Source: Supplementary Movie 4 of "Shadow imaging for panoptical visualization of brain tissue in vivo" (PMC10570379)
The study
The authors label the fluid between cells in living mouse brain tissue with a fluorescent dye that does not cross membranes, so that unlabelled cells appear as 'shadows', and image it with ordinary confocal, light-sheet and 2-photon microscopes.

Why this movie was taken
It is the time-lapse example of confocal shadow imaging (COSHI). It shows the CA1 area of the hippocampus in a living organotypic (cultured) slice from a wild-type mouse, bathed in 100 µM Calcein. There is one panel and one channel, and no cell type is specifically labelled. The grey scale appears inverted: dye-filled extracellular space is dark, and cell interiors, which exclude dye, are light. The large light shapes include cell bodies; the finely textured area is neuropil. One frame every 5 s, 100 frames; the printed clock (min:s) runs from 00:00 to 08:15. The stated field for time series is 125 × 62.5 µm; the movie may be slightly cropped, and the frames shown have no scale bar.

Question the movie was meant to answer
What happens to the image and to the visible tissue structure when the same field is imaged repeatedly over several minutes?

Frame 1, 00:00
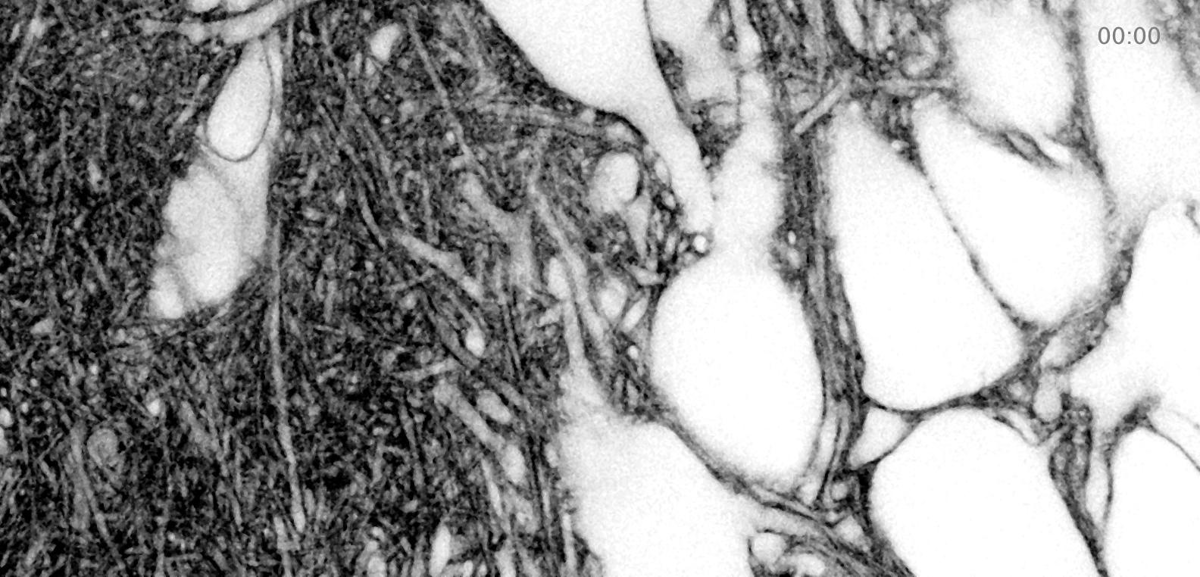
The living tissue here is CA1 of a cultured hippocampal slice, where densely packed cell bodies, probably mostly pyramidal neurons, border a neuropil of dendrites, axons and glial processes. Between them runs a continuous extracellular space, the route for ions, transmitters and nutrients. In brain tissue generally it fills about a fifth of the volume, in clefts often only tens of nanometres wide, so the dark seams here are blurred wider than the real gaps.

Calcein stays in that fluid as long as membranes are intact. The large somata exclude it, which suggests sound membranes at the start; a ruptured cell should fill with dye and darken. Thin dye-filled clefts separate neighbouring somata, some of which taper into thick processes, while bundles of fine neurites thread between them.

In the neuropil lies a lobed, pale cell with faint internal partitions, next to or partly around an oval compartment outlined by a thin dye-filled line. It might be a glial cell, perhaps microglia, but shape alone cannot settle this.

The time series tests whether repeated illumination spares the tissue. Freely diffusing dye should replace bleached molecules, whereas phototoxicity could appear as swelling, beaded neurites or dye entry. One frame cannot show motion, so this is the structural baseline.

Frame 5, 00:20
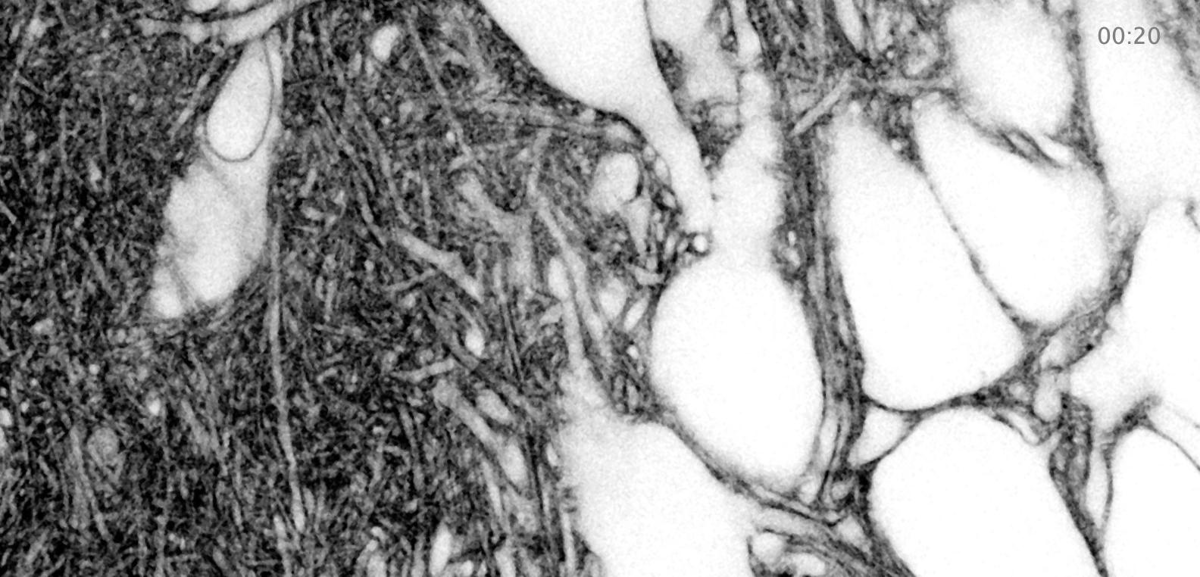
The tissue holds its architecture through the first five scans, while the dye signal between the cells dips slightly. The somata keep their outlines and still exclude Calcein, so there is no sign of leaking membranes or swelling. In the neuropil, the same branched processes and thin neurites keep their calibre and course, with no beading. The lobed cell's partitions show no clear change. Twenty seconds is short for most structural remodelling of neurites, so this stability is expected, and slow phototoxic damage could still appear later.

The extracellular seams remain clearly dye-filled, but their displayed signal falls by about 3–4%, with most of the drop in the first 10 s. Bleaching that is then largely balanced by inflow could look like this: a dye this small should spread tens of micrometres through the extracellular space in the 5 s between frames, and such exchange is thought to make bleaching nearly negligible in shadow imaging [PMC10902105]. A change in illumination or display scaling would look the same, so the dip alone does not identify bleaching.

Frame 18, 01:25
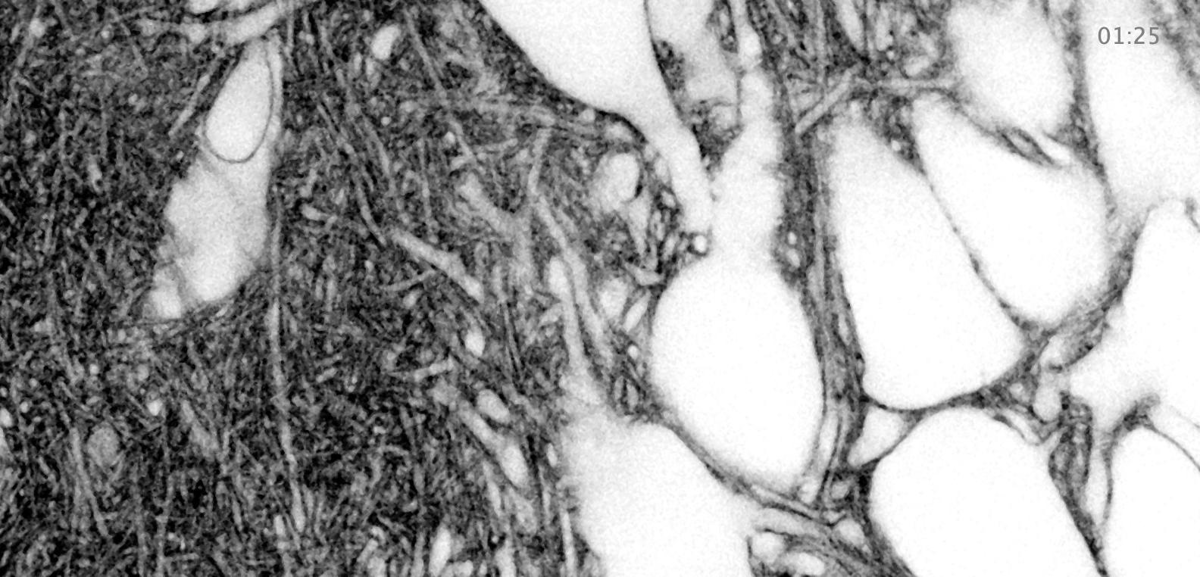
Most of the tissue stays put over this further minute, but a small shift in depth relative to the focal plane probably alters which membranes are cut. In the lobed neuropil cell, the dye-marked partition between the main body and the small terminal lobe becomes slightly more distinct by 01:25, and the cell's edge beside it looks more notched. At the same time the long neurite passing this cell fades along part of its upper stretch, and fine structures on the far side of the field, near the somata, change too. Membrane folding or a thin process pressing in, as in a motile glial cell, should alter only this cell, so a new depth of cut explains the combination better. The cell's identity remains a guess.

The somata still exclude Calcein and keep their outlines, and neurites show no beading, so seventeen scans have caused no visible membrane damage or swelling. The clefts stay dye-filled, though their signal is another 1% or so lower than at 00:20. The loss comes partly in small drops between consecutive scans, which bleaching alone would not readily produce.

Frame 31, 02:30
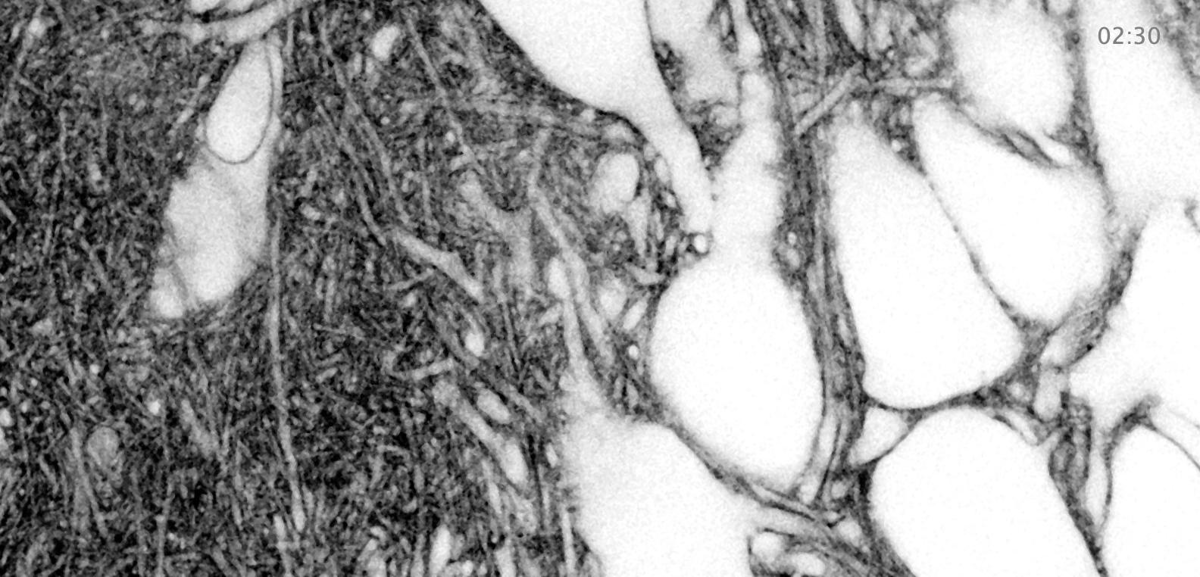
The tissue stays structurally steady through about thirty scans. The lobed neuropil cell keeps its overall footprint, and its small terminal lobe stays set apart by the same dye-marked partition, so the change seen by 01:25 has not gone on to detach or retract the lobe. A faint arc across the main body sharpens and softens without a consistent direction. It could mark a membrane fold or a neighbouring process lying near the focal plane, where tiny movements would alter its contrast, so it is not good evidence of active remodelling. The neighbouring oval compartment keeps its thin, continuous dye-filled outline.

The long neurite beside this cell is again easier to follow along its upper stretch, so its earlier fading was not a lasting loss; small focus fluctuations now fit better than steady one-way drift.

The extracellular Calcein signal drops by about 3% between two scans at 02:15 and then stays level. Fine structure does not change across that step, and bleaching or dye diffusing away should act more gradually, so a change in illumination, detection or display scaling is the likelier cause. The somata still exclude Calcein, and the clefts stay open and dye-filled, with no visible swelling or neurite beading.

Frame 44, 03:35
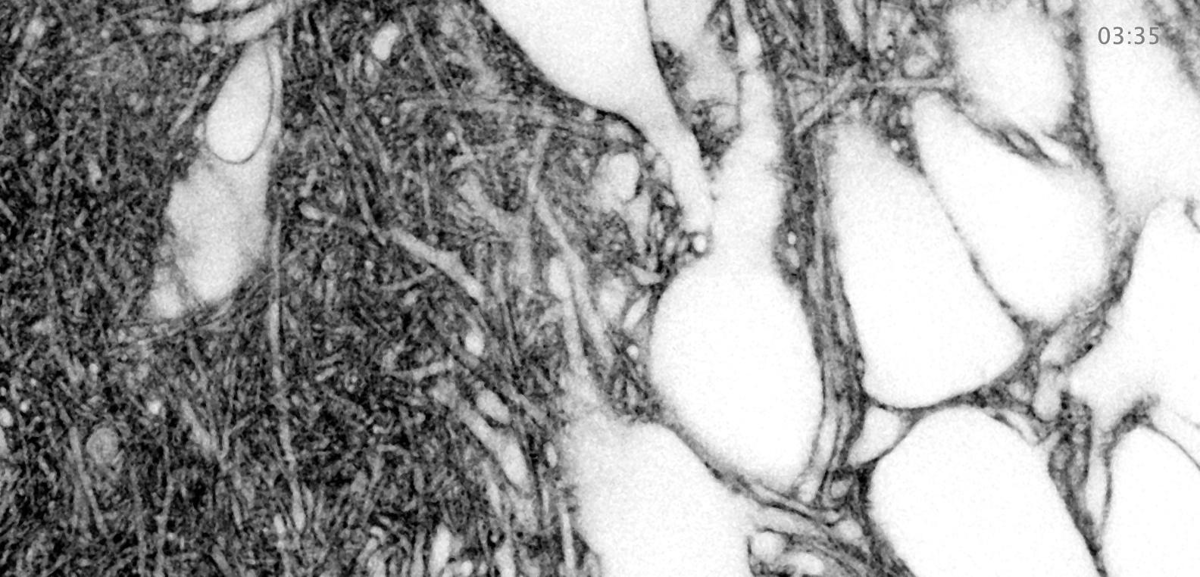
The tissue has probably moved slightly in depth relative to the focal plane, rather than remodelled. By 03:35 a thin side process can be followed between the thick neurite in mid-neuropil and a small swelling near the lobed cell; that swelling was already visible at 00:00, so the process has not just grown out to it. The long fibres that approached the thick neurite from above have become harder to trace. On the other side of the lobed cell, a tiny dye-rich spot at the end of a short pale profile, faint before, becomes distinct. These scattered structures change together, whereas real outgrowth or retraction should be local. Slow sample or stage movement of a fraction of a micrometre could do this, because many neurites are thinner than the optical section.

The lobed cell keeps its position and footprint. The partition at its terminal lobe carries more dye signal than at 02:30, in step with the changes elsewhere, so the same depth change could account for it, which weakens my earlier suggestion of membrane folding or an invading process.

Large somata vary little with such a shift. They still exclude Calcein, the clefts stay open and dye-filled with a level signal over this minute, and neurites show no beading, so about 44 scans have caused no visible injury.

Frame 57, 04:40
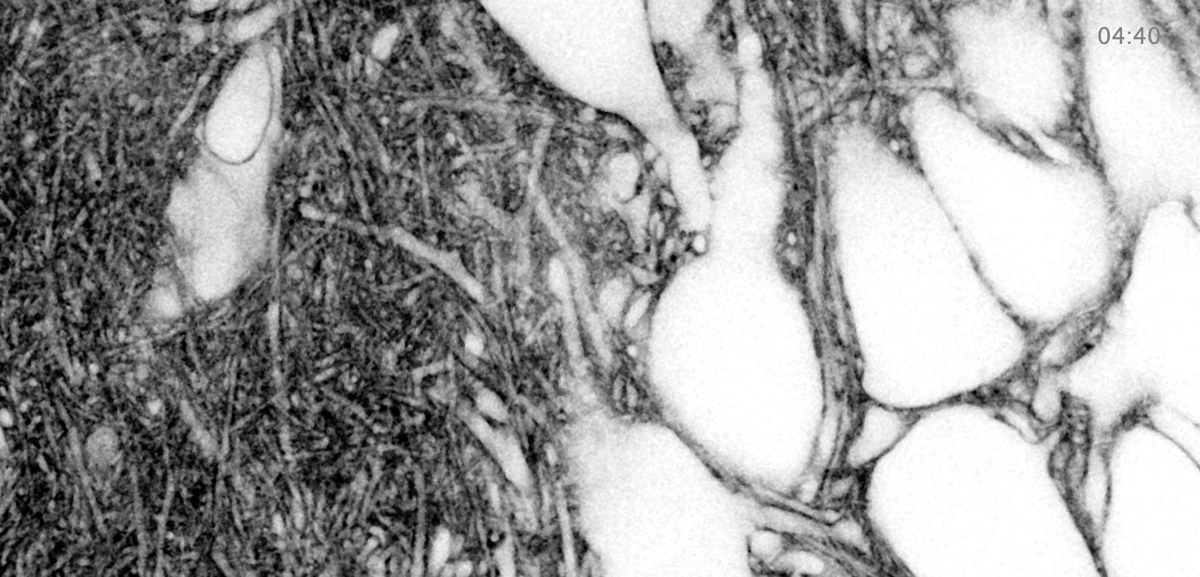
The tissue shifts quickly in depth through the focal plane late in this interval, roughly between 04:15 and 04:40, while its architecture holds. Where the soma at the neuropil border tapers into its process, the pale join becomes grainier and less continuous by 04:40. Dye leaking through a damaged membrane should darken the whole cell, yet its body still excludes Calcein; more likely the optical section now grazes the tapered surface and includes surrounding dye-filled clefts.

Elsewhere, the thick mid-neuropil neurite can be followed more continuously toward its far end, while the faint inner ring of the small round profile low in the neuropil blurs, though the profile itself stays as pale as before. The lobed cell's partition takes on more dye signal and its interior looks slightly darker and more mottled at the same moment. Such simultaneous, scattered changes fit a new depth better than growth, retraction or leakage into one cell. Net drift now seems likely, in addition to the back-and-forth focus fluctuation I favoured at 02:30.

The lobed cell keeps its footprint and terminal lobe. After about 57 scans, the clefts remain open and dye-filled at a level signal, with no visible swelling or widespread beading.

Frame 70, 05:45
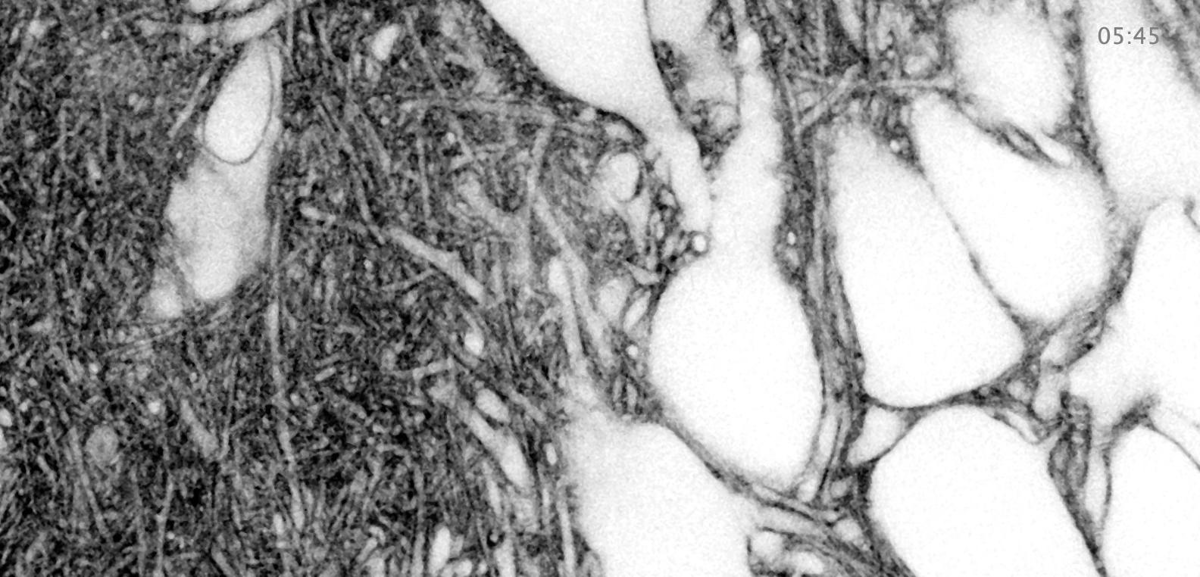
The tissue moves partly back toward its earlier depth in the first half-minute of this interval and then stays nearly steady, without visible remodelling. The grainy join of the border soma becomes more continuous again, as expected if the optical section had only grazed its surface. A small oval profile beside the lower soma becomes clearer, and the long neurite passing the lobed cell can be followed a little farther, while the thick mid-neuropil neurite keeps its calibre and course. These changes fit fixed processes being cut at a new depth; a local shape change in the oval profile cannot be excluded.

The lobed cell keeps its footprint, and its interior becomes slightly paler and less mottled than at 04:40. That reversal argues against Calcein entry, since leaked dye should spread and darken the cell steadily.

After about 70 scans, the large somata still exclude Calcein and the clefts between them stay open and dye-filled, so membranes still appear sealed. The extracellular signal, level since 02:15, begins to fall again and is about 2% lower by 05:45, partly through another drop between two scans.

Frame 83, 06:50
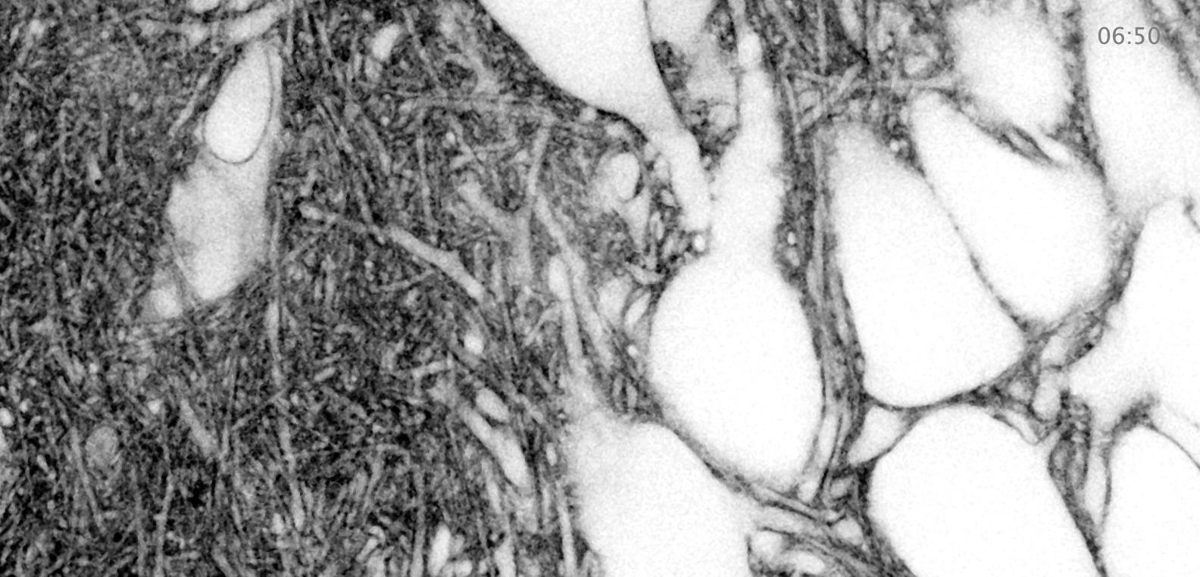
The tissue shows no clear remodelling over this minute, and its membranes still appear sealed after about 83 scans. The lobed cell keeps its footprint and terminal lobe, and its interior does not darken steadily, so Calcein entry remains unlikely. The partition at the terminal lobe has stayed broader and richer in dye since about 03:35 than in the first minutes, but this follows the slow depth shift seen across the whole field, so it is not evidence of the lobe separating.

Among the upper somata, the thin crossing neurite looks less continuous, while the thick mid-neuropil neurite keeps its calibre and course. Small depth movements explain this selective fading more simply than retraction, because slender processes leave the focal plane first.

The large somata still exclude dye, and their clefts remain open and dye-filled, with no visible swelling or widespread beading. The extracellular signal is now falling slowly and steadily, by about 2% over this minute. Bleaching, loss of dye from the slice or deeper focus could each contribute. Slower or biochemical light damage would not necessarily show here.

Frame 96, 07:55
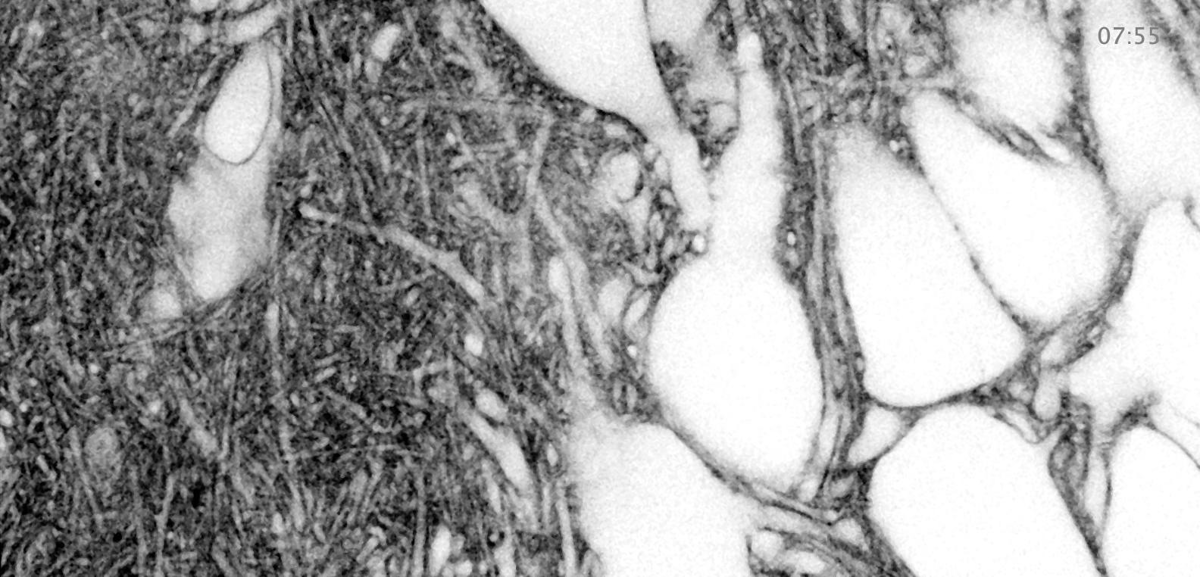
The tissue still looks structurally intact after about 96 scans, close to the end of the series, and the gradual structural change is again one of depth. The lobed cell's terminal lobe is now set off by a wider cleft with fine, neurite-like strands in it, and the cell's lower flank merges more with the fibres beneath. The optical section is probably reaching the edge of the cell, where neuropil wraps its surface. Slow withdrawal of the lobe cannot be ruled out, but the lobe itself barely moves, and its cleft widens in step with changes far from this cell.

The small round profile low in the neuropil again shows a faint inner ring, which had blurred at 04:40. A small ring-like profile beside the upper soma's process also becomes clearer. Such recovery argues against degeneration.

The large somata still exclude Calcein without swelling, their clefts remain dye-filled, and neurites show no widespread beading. Repeated imaging has therefore caused no visible acute injury over nearly eight minutes. The dye signal, however, has kept declining, by about another 2% since 06:50, and now stands roughly 12% below the first scan; the clefts are still easy to follow.

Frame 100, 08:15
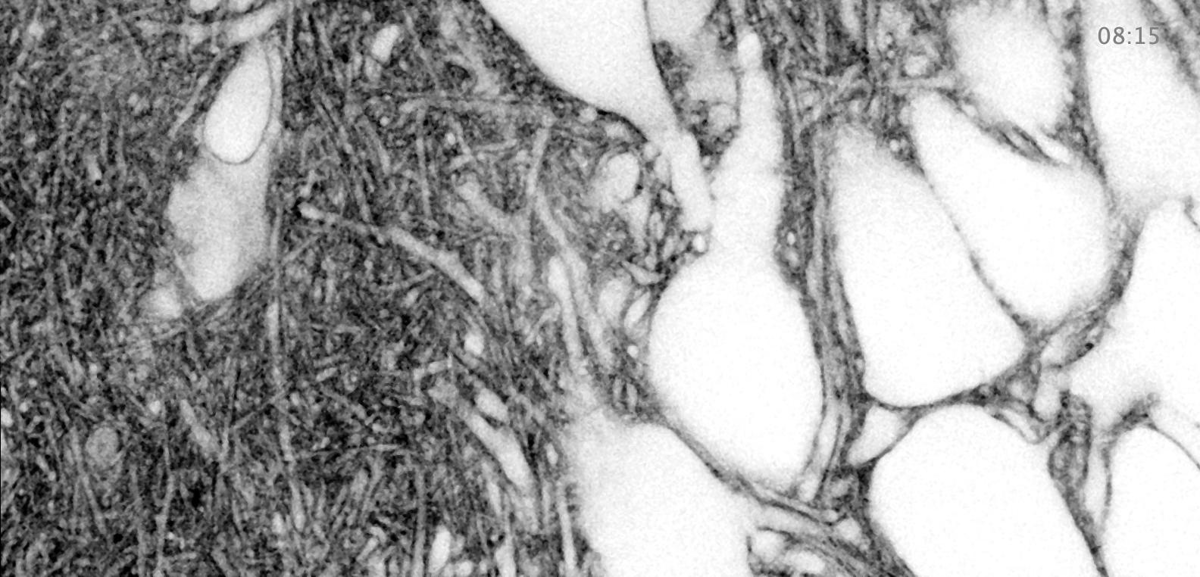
The tissue ends the series with its architecture intact, and these last 20 s add only small, local changes. Beside its terminal lobe, the lobed cell's flank becomes slightly more notched, while the paired straight neurites beneath the lobe fade and a thin neurite crossing near its opposite flank gets easier to follow. Such mixed gains and losses again fit a slightly different depth of cut, although a small movement of the cell's edge remains possible.

The cleft beside the branched soma still holds the same tiny dye-rich spot that lay there at 00:00, so it is a stable feature, perhaps a local widening of the extracellular space or a small dye-filled profile. The neighbouring somata still exclude Calcein.

Over 100 scans, the large somata show no dye entry or swelling and neurites show no widespread beading. The clefts stay dye-filled, although the displayed extracellular signal is about 13% lower than in the first scan. The movie thus supports good short-term structural tolerance and usable labelling, but does not test delayed or functional damage.

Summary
In this cultured CA1 slice, Calcein fills the continuous extracellular space, while intact membranes keep it out of cells. Somata, probably mostly pyramidal neurons, thus appear as shadows separated by dye-filled clefts beside dense neuropil. Over 08:15 the large somata kept their positions, outlines and dye exclusion, and neurites showed no widespread beading.

The visible structural changes were small and scattered. A slender branch of the thick mid-neuropil neurite became traceable by 03:35, while fibres above that neurite faded. The cleft setting off the lobed cell's terminal lobe became wider and richer in dye, while a fainter arc across the cell's main body lost contrast. A tiny dye-rich spot at the end of a short neuropil profile sharpened by 03:35. These structures changed together with fine structure on the far side of the field: slightly at 01:25, strongly around 04:30–04:40, then partly back, then slowly onward. That shared timing points to movement through the focal plane rather than remodelling, since thin processes enter and leave an optical section easily.

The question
The movie answers this largely for structure and partly for signal. Structurally, 100 scans caused no visible acute damage: 00:00, 04:40 and 08:15 show the same somata, without swelling or dye entry, and the same main neurites. Most soma interiors are displayed at saturation, so a very slight dye entry could be hidden.

The image stayed readable to the end, but the displayed extracellular signal fell by about 13% in the neuropil. It dipped 3–4% in the first 20 s, dropped about 3% between two scans at 02:15, stayed level until about 04:40 and then declined slowly to the end. The early dip and late decline could include bleaching or dye loss; the sudden drops, without any change in structure, suggest illumination or display scaling. Diffusion of fresh dye is thought to offset bleaching almost completely in shadow imaging [PMC10902105], but this movie does not prove it, because it has no bleaching test, unilluminated control, or functional or delayed readout.

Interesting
First, the lobed cell may be a motile glial cell, yet its changes follow the field-wide depth shift almost exactly. Confidence in real remodelling is therefore very low. Z-stack time-lapses with a microglial or astrocyte reporter would test identity and movement.

Second, the slender branch of the thick neurite appears to end in a small swelling near the lobed cell. The swelling was already present at 00:00, and its tip brightens and dims with the same depth shift, so growth is unlikely. It could be a spine-like or glial process, or a contact with that cell. Sparse membrane labelling in three dimensions, then electron microscopy, would resolve it.

Third, two tiny dye-rich spots persist: one beside the branched soma from 00:00 to the end, and one at the end of a short neuropil profile, faint at first and distinct from about 03:35. They could be fluid pockets, dye-filled damaged processes or endocytosed Calcein. Longer imaging with dye washout would help: extracellular dye should clear, whereas trapped dye should remain.

